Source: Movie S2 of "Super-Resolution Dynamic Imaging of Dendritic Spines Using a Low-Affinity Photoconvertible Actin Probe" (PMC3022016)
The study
The authors use single-molecule localization microscopy (PALM) in cultured rat hippocampal neurons to image the actin cytoskeleton of dendritic spines below the diffraction limit, and combine it with quantum dot (QD) tracking of the plasma membrane.

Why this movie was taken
It illustrates the simultaneous two-channel recording in a live neuron at 27 days in vitro. The neuron co-expresses ABP-tdEosFP, a photoconvertible probe that binds F-actin reversibly, and GFP-GPI, a membrane construct tagged from outside with antibody-coupled 705 nm QDs. Top: raw camera signal of single photoconverted ABP-tdEosFP molecules. Middle: cumulative map of their detected positions (blue dots on white). Bottom: QD signal, with its trajectory drawn over it (apparently the red trace). Camera exposures in such recordings are 25 ms; the time between movie frames is not stated and no clock is printed. Field of view 5 µm × 3 µm; scale bar 1 µm.

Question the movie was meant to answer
What shapes do the actin detections and the QD trajectory trace out as they accumulate, and how do the two compare in position?

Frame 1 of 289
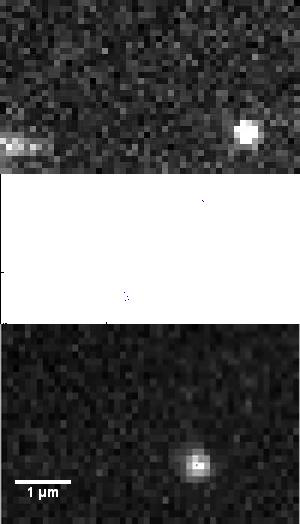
A mature hippocampal neuron (27 days in vitro) carries excitatory synapses on dendritic spines, small protrusions whose shape depends on branched and bundled F-actin that keeps turning over by polymerisation and depolymerisation. ABP-tdEosFP binds these filaments weakly and reversibly, so unbleached probe from the cytosol can keep replacing bleached molecules, and each photoconverted molecule that stays put long enough reports a place where F-actin probably lies. GFP-GPI sits in the outer leaflet of the plasma membrane, held by a lipid anchor with no direct contact with actin. An antibody-coupled quantum dot on it reports lateral diffusion over the cell surface, which spine geometry and the cortical cytoskeleton may restrict. The experiment therefore compares the inner scaffold with the path of a membrane molecule.

At this moment the neuron reveals almost nothing of its architecture. One photoconverted probe molecule emits strongly, with a weaker elongated signal at the field's edge, and only a few actin detections have accumulated, in two separate places. One compact QD signal marks a labelled membrane site, with no path yet drawn. Each spot's width is set by diffraction, not by structure, so neither a spine or dendrite outline nor the QD's relation to actin can be judged yet.

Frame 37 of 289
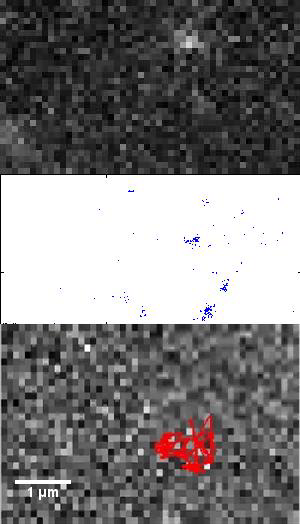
The GPI-anchored membrane molecule is diffusing within a restricted patch of membrane. The QD path spread to about 1 µm across by frame 19, and since then it has mostly recrossed that area, with a dense knot on one side and longer excursions on the other. A molecule with no direct contact with actin should wander freely on open membrane, so this retracing probably reflects the closed surface of a spine head or a local barrier; a small projected area alone cannot separate these. The QD spot is lost in noise by frame 37, probably through blinking, so straight segments may bridge dark gaps.

Photoconverted ABP-tdEosFP molecules now form several dense groups among scattered single detections. One group appeared abruptly between frames 25 and 31, consistent with one or a few probes held on F-actin and detected repeatedly, so density does not yet measure filament amount. No continuous actin outline exists, and the differently cropped panels make overlap with the QD path uncertain.

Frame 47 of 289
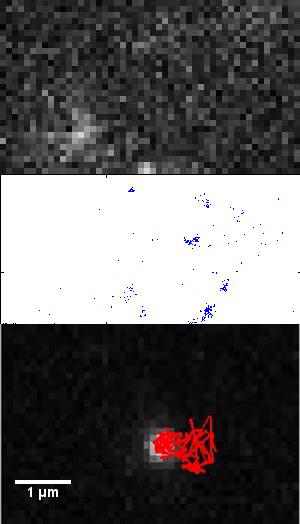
The GPI-anchored membrane molecule is still held in the same patch. Its QD is dim in frames 39, 40 and 42 but bright at 41 and, apart from a dimmer frame 46, from 43 onward, always at or near the knotted edge of its path, which supports blinking rather than escape. The knot has filled in, but the roughly 1 µm outer bounds have barely moved. The molecule therefore seems to linger on that side, perhaps where membrane curves steeply or diffusion is slowed.

F-actin is now sampled at more sites. The dense ABP-tdEosFP groups hardly grew, as expected if their few probes bleached or unbound, while sparser groups gained detections. Compact emitters recur at two places with dark gaps, consistent with blinking or successive binding at persistent F-actin. Fainter, broader signals wander between frames and are probably unbound probe diffusing during the exposure or out-of-focus molecules. The groups remain separate, so actin does not yet trace a spine outline.

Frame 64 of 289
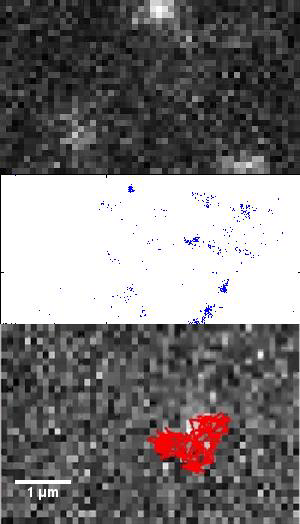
The GPI-anchored membrane molecule has left the knotted side, where it still sat at frame 50, and reached membrane it had not visited before. Its QD crosses the old patch by frame 53, passes the far edge by frames 54 to 58, then keeps recrossing a new lobe, dim at 61 and 62, bright at 63 and dim again at 64. The path now spans about 1.5 µm and bends, so the earlier 1 µm bounds were not a fixed barrier. Free diffusion stalled for a while by slow or curved membrane now fits better than a sealed corral, though the path could also follow a contoured spine surface.

F-actin is being sampled more widely: a sparse ABP-tdEosFP group has become dense, and a loose band now extends from the central group, perhaps along one actin structure. One compact emitter keeps almost the same place from frame 50 to 57 and is missing only at 53, as with a bound probe that blinks, or rebinding at one site. A broad signal keeps returning to one place, so I would now favour probe out of focus there over freely wandering molecules. No spine outline is closed yet.

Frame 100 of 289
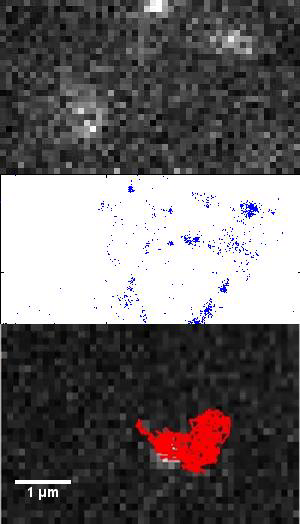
The GPI-anchored membrane molecule still moves freely between neighbouring patches but keeps coming back. Its QD makes a brief run past the old knotted side by frame 76, leaving a thin spur, returns toward the newer lobe by frame 88, and is back at the knotted side by frame 100. The path now spans about 1.7 µm, yet most new steps fill the same bent band. The newer lobe is now filled almost as densely as the knot, so the knot no longer needs specially slow membrane. Ordinary diffusion over a contoured surface, perhaps a spine, fits better.

F-actin sampling is uneven: one ABP-tdEosFP group swelled as compact emitters recurred nearby, while several older groups barely grew. Two small clusters appeared, one between frames 94 and 100, and the loose band broadened. Large, broad signals at frames 70 and 88 were absent from those places six frames later, so mobile or briefly bound probe remains likely alongside out-of-focus probe. Two sparse flanks now hint at an outline, still open.

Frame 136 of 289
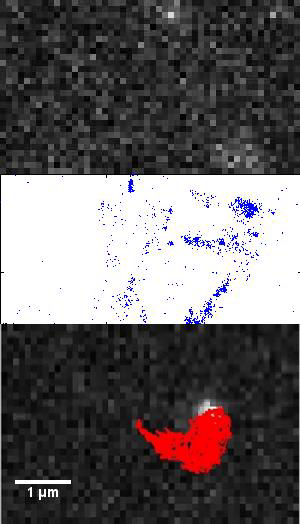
The GPI-anchored membrane molecule now moves through membrane it has already explored. Its QD is at the spur's tip at frame 104, near its base at 106 and at the far lower edge by 112. It is lost in noise at frames 118, 124 and 129, probably through blinking, yet shines on the far flank and upper lobe in between, at 120 to 123 and 126 to 127, and reaches the tip of the newer lobe at 136. Despite these end-to-end moves, the bent outline of about 1.7 µm has hardly grown, and new steps mainly fill its gaps. I would therefore restore some weight to confinement: diffusion looks free within the area but limited at its edges, as on a spine-like surface with a narrow exit, though a cortical actin barrier could do the same.

F-actin begins to resolve into linear structures. Separate ABP-tdEosFP groups merge into an oblique strand about 1 µm long, and the central group joins the loose band. Emitters recur near one place around frames 107 to 110 and 114 to 118, consistent with repeated sampling of persistent filaments rather than new assembly. The outline stays open, and the unequal panel crops still prevent a reliable overlay with the QD path.

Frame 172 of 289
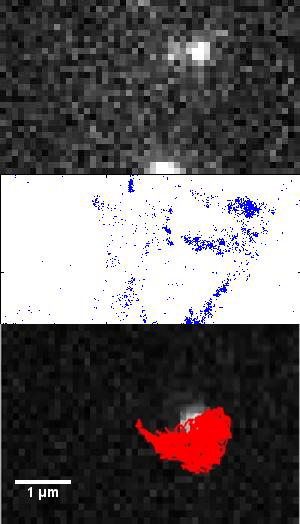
The GPI-anchored membrane molecule keeps patrolling the same bounded area, and now also crosses the notch in its bend. Its QD is at the lower edge at frame 142, the far flank at 148 and the tip of the newer lobe near its concave side at 154. At 163 and 164 it loops through previously empty membrane in the notch, then is at the lower edge at 166 and back on the concave side at 172. The 1.7 µm span does not change, but the bent band is turning into a filled triangle, so the notch was undersampled membrane rather than a barrier. Such rapid mixing with persistent outer limits further favours local free diffusion over a closed or narrow-necked surface, though a cortical barrier remains possible.

ABP-tdEosFP detections extend the actin map locally. A short strand thickens by frame 160, the central band gains points, and a small cluster builds on the sparse flank by frames 166 to 172, while the oblique strand hardly changes. The strand, band and upper dense group now loosely surround a sparse area about the size of the QD patch, perhaps a spine head.

I earlier linked emitters to growing groups, but those at frames 148 and 160 do not clearly match these sites, so that pairing is uncertain.

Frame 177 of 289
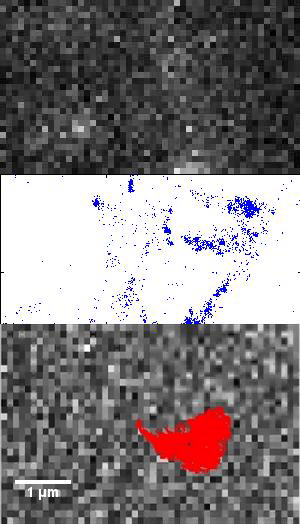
The GPI-anchored membrane molecule crosses its patch quickly but still does not leave it. Its QD stays on the concave side through frames 172 to 174, fading there, then lies about 0.9 µm away at the lower edge by frame 175 and on the adjacent flank at 176. At frame 177 it cannot be told from noise, probably through blinking. New steps only fill small gaps near the border, so fast mixing within stable limits still fits, without separating spine geometry from a cortical barrier.

F-actin sampling is concentrated at one site: a sparse ABP-tdEosFP group on the outer flank becomes a dense cluster, while the oblique strand and central band hardly change. Over the same frames one compact emitter persists almost in place from 172 to 176 and is gone at 177, as expected for a bound probe that then bleaches, blinks or unbinds. It may have produced that cluster, but their positions do not match directly across the panels. The cluster therefore probably reflects repeated detection, not local actin assembly.

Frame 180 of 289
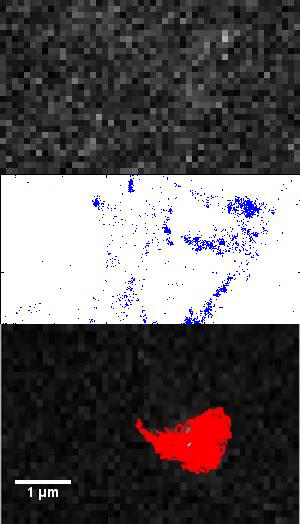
The GPI-anchored membrane molecule is still inside its patch after a dark spell. Its QD remains lost in noise at frame 178, then at 179 and 180 the surrounding noise darkens, as expected if the display rescales to a QD emitting brightly again. Light shows at the lower edge at 179, then through small gaps in the middle of the path at 180, probably a move of about half a micrometre. This return supports blinking at 177 rather than loss of the QD or escape. The 1.7 µm outline does not grow, so diffusion within lasting limits still fits.

A compact ABP-tdEosFP emitter shines at frames 178 and 179 at the same place as the emitter that held from 172 to 176, and has gone by 180. The gap at 177 was therefore more likely a blink of one bound probe, or a new probe binding at the same site, than a final bleaching step; either way F-actin probably persists there. Broader signals change place and fade over the same frames, suggesting mobile or out-of-focus probe. Only a few detections join the actin map, whose strand and band are nearly unchanged, so bright emission need not build a visible cluster.

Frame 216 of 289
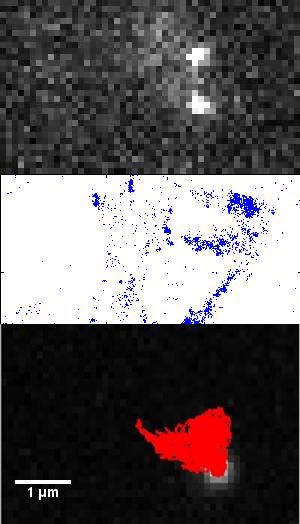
The GPI-anchored membrane molecule has stopped mixing across its whole patch and now lingers at one corner. Its QD is at the upper outer flank at frame 186 and lower on that flank at 192. From 195 to 216, where it can be located, it stays within about 0.35 µm of the lower outer corner, about twice as long as its earlier stay at the knot. Its steps there fill a former indentation and push the border out by only 0.1 to 0.2 µm. This suggests temporary slowing or trapping, perhaps at a membrane fold, a spine-neck entrance or a crowded cortical region. It weakens my picture of uniformly free diffusion inside fixed limits. The path can gain several steps between successive movie frames, so brief departures cannot be excluded.

ABP-tdEosFP detections build mainly at existing sites: the small flank cluster lengthens by frame 192, the upper dense group gains a second lobe, and the outer band thickens modestly. The oblique strand changes little. Compact emitters recur at nearly the same place in frames 195 to 197 and 214 to 216, probably repeated binding or blinking at persistent F-actin, but none can be firmly matched to a cluster.

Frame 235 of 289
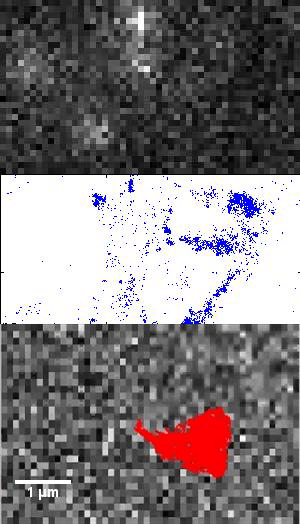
The GPI-anchored membrane molecule has escaped the corner where it lingered, so whatever slowed it there was transient. Its QD stays at the corner through frame 219, slips about half a micrometre along the lower edge at 221 and 222, and returns to the corner at 224, probably still there at 225 when dim. By 227 it has reached the tapered part of the patch, it remains there through 232, and at 234 it shines at the narrow tip. It cannot be told from noise at 235, probably through blinking. Its steps fill gaps in the taper while the outer limits hold, which restores diffusion within a bounded surface over lasting trapping.

F-actin gains detections mainly in the outer half of the central band, the upper dense group and the flank cluster, which widens from frame 225 to 235; the oblique strand barely changes. A compact emitter sits near one place at frames 225 and 226, and others flash at 229 and 233, as expected for brief binding. None can be assigned to a cluster, because the raw signal and the map are not visibly registered. Comparing actin with the QD path by eye would therefore mislead, and my suggested spine-head match is doubtful.

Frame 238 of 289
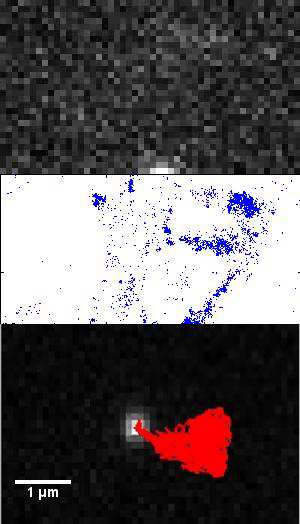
The GPI-anchored membrane molecule is at the narrow tip of its tapered patch, where it also shone just before going dark. Its QD remains lost in noise at frame 236, then emits strongly at that tip in frames 237 and 238, which supports blinking rather than loss at 235. The tip was already part of the path and does not lengthen, so the molecule is revisiting an existing limit. A narrow extension would fit the entrance to a spine neck, or a thin membrane fold, but these few bright frames cannot show whether the molecule is slowed there.

One compact ABP-tdEosFP emitter holds its place in frames 236 and 237 and is gone by 238, as expected for a probe bound to F-actin that then bleaches, blinks or unbinds. A second emitter persists at the field's edge, where it matches no dense group. The actin map gains no visible structure.

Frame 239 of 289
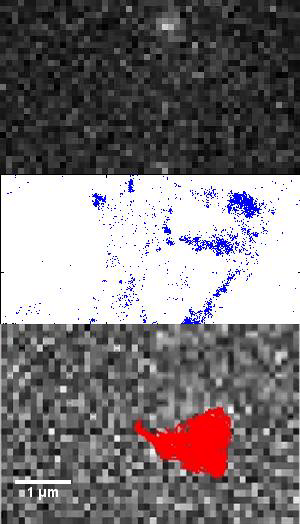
The GPI-anchored membrane molecule cannot be followed at this moment, because its QD has gone dark. The QD was bright at the narrow tip in frame 238, but by 239 no spot stands out there or elsewhere, and the rescaled display shows only noise. An abrupt loss between neighbouring frames fits blinking better than escape, since a molecule that had simply diffused away should still shine nearby, though a move out of focus is possible. The path gains nothing visible, so how long the molecule stays at the tip, and whether it is slowed there, remains open.

The ABP-tdEosFP probe at the field's edge has almost disappeared, as expected if it bleached, blinked or unbound. A weak, compact emitter now appears near the opposite edge, probably another brief binding event or a return from a dark state. The actin map shows no new structure, so this turnover of signal says nothing about filament assembly or loss.

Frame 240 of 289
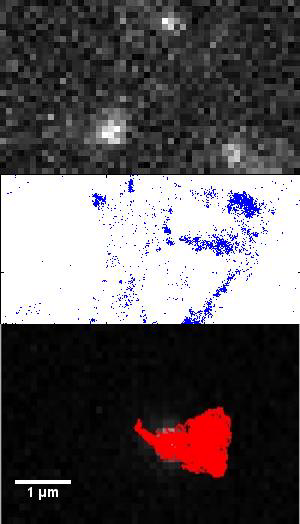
The GPI-anchored membrane molecule has left the narrow tip and is back in the wider part of the taper, so it was not firmly trapped there. Its QD emits strongly again after the dark frame 239, with light showing above and below the path about half a micrometre from the tip. This return supports blinking over escape. The move stays within membrane already explored and adds no visible limit, which fits diffusion in and out of a narrow extension, though a spine neck and a thin fold still look alike.

The weak ABP-tdEosFP emitter near the edge stays nearly in place and brightens, consistent with a probe held on F-actin through both frames. Two more emitters appear, probably newly photoconverted, newly bound or returned from a dark state. None can be assigned to a group in the actin map, which does not visibly change.

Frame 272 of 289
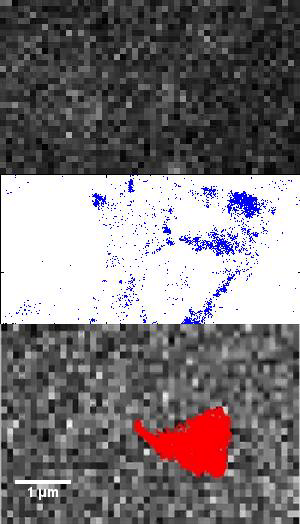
The GPI-anchored membrane molecule keeps moving between the two ends of its patch without finding new membrane. Its QD lies at the lower edge near the outer corner between frames 245 and 254, is back in the taper at 256, then visits the upper side at 260 and the lower edge at 262, and stays at or near the narrow tip from 267 to 271. At 272 no spot rises above noise, probably through blinking. Both the region near its earlier stopping corner and the tip are thus reached and left repeatedly, so neither holds it for good. The outer limits move by less than 0.1 µm while gaps fill, which fits diffusion over a spine-like surface with a narrow extension, though a cortical barrier remains possible.

ABP-tdEosFP still binds, mostly at known sites. The upper dense group, the band and a sparse group beside the upper one keep gaining detections, as does a sparse group in the outlying corner. One compact emitter stays in place at 256 and 257, where another had shone at 250, consistent with rebinding or blinking at persistent F-actin. The main pattern therefore persists because the same places are sampled again, which does not show that filaments stopped turning over.

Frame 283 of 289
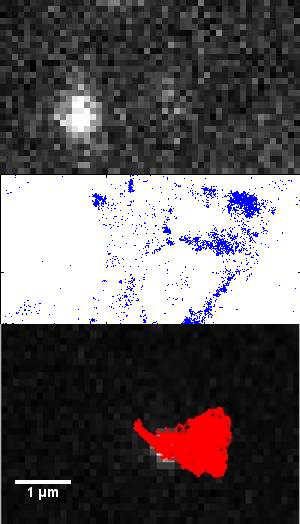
The GPI-anchored membrane molecule is still mixing within its established patch. After the dark spell at 272, its QD shines at the lower edge by 274 and is lost in noise at 277 and 279, probably through blinking. It then returns on the upper side of the taper at 280 and 281 and the lower side at 283. New steps only fill small gaps along the taper, so the fixed limits persist. Its repeated crossings of the taper suggest lateral movement over continuous membrane, probably a spine-like surface, without ruling out a cortical barrier.

ABP-tdEosFP continues to give brief signals, and new detections only thicken existing groups, chiefly the upper dense group and the outer band, so the shape of the F-actin map holds. Two compact emitters at 277 are gone by 279, as expected after bleaching, blinking or unbinding. The bright, broad signal at 283 lies in the region where broad signals have kept returning, more like moving or out-of-focus probe than firm binding. Actin–membrane overlap remains unproven.

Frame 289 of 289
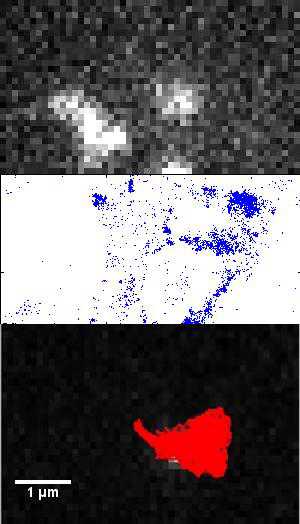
The GPI-anchored membrane molecule ends the movie still diffusing in the broad part of its taper. Its QD stays on the lower side through frames 283 to 286, jumps about half a micrometre to the upper side at 287 and 288, and is back on the lower side at 289. New steps fill only small notches, so the final path is a filled, tapering patch about 1.7 µm long with one narrow tip. This fits a spine-like surface with a narrow extension, though a cortical barrier remains possible.

ABP-tdEosFP is detected repeatedly near one place in frames 285 to 287 and 289, within about 0.3 µm of where an emitter held from frame 50 to 57. This return to the same neighbourhood so much later is consistent with blinking or rebinding at persistent F-actin, though it cannot show that the same filaments remain. The elongated signal at 289, absent one frame earlier, is probably moving probe or several overlapping molecules.

The F-actin map does not visibly change in outline, ending as patches, a band and an oblique strand rather than a closed outline. Its registration with the membrane patch remains unproven.

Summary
Mature hippocampal spines are shaped by F-actin beneath a fluid plasma membrane. ABP-tdEosFP binds F-actin weakly and reversibly, so brief emissions sample persistent structures; the QD follows a GPI-anchored molecule with no direct contact with actin. No clock is shown, so times are frame numbers.

The membrane molecule explored about 1 µm by frame 19, entered a new lobe at 54–64, and reached about 1.7 µm by frame 76. It then mostly refilled this area, crossing the notch in its bend at 163–164. It lingered at one outer corner from 195 to 219, returned there briefly at 224–225, moved into the taper by 227, and visited the narrow tip at 234–238 and 267–271. Dark spells followed by return inside the patch (177–179, 239–240) support blinking.

F-actin appeared first as isolated groups. An oblique strand about 1 µm long and a central band emerged by frame 136. Later detections mainly thickened the band, the upper dense group and the flank cluster, continuing to the end while the overall pattern held. This accumulation reflects sampling; it shows neither filament assembly nor arrest of turnover.

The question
Partly answered. The shapes are clear: by frame 289 the actin detections form dense patches, a central band and an oblique strand, without a closed outline, while the QD path forms a filled, tapering patch about 1.7 µm long with a narrow tip. Frames 100, 180 and 289 show the build-up. Actin detections are patchy and spread well beyond the patch's width, while the QD path fills one area.

Their relative position is not resolved. The panels are cropped differently, and individual emitters do not match new map detections better than chance in any orientation, upright or mirrored; detections from exposures not displayed may be one reason. Neither overlap nor a spine boundary can be claimed.

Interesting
First, the membrane molecule lingered at one corner for about 25 movie frames (195–219), about twice its next longest stay, and then left. This could mean transient trapping, a fold seen edge-on or chance. Confidence is moderate that it lingered, low for the cause. Step-size analysis against simulated diffusion, many QDs and 3D tracking would test it.

Second, the patch already had about 80% of its final area by frame 100, yet the molecule crossed it repeatedly. A spine-like surface with a narrow extension, or a cortical barrier, could limit it. In other hippocampal neurons a septin barrier at the spine neck slowed transmembrane and inner-leaflet molecules but not detectably GPI-anchored ones [PMC4262254], which makes such a septin barrier a less likely cause here. I am fairly sure of the limits, not their cause. A membrane label with 3D super-resolution would test geometry; latrunculin would test actin, while checking for changes in spine shape.

Third, ABP-tdEosFP detections kept adding to the band and dense groups, and the raw signal returned to a few places, one used at 50–57 and again nearby at 285–289. Stable F-actin scaffolds could be sampled repeatedly, but one blinking molecule could inflate a cluster. Confidence is moderate for persistent pattern, low for filament amount. Blink-corrected counting, an actin-binding-deficient probe and jasplakinolide or latrunculin would help.

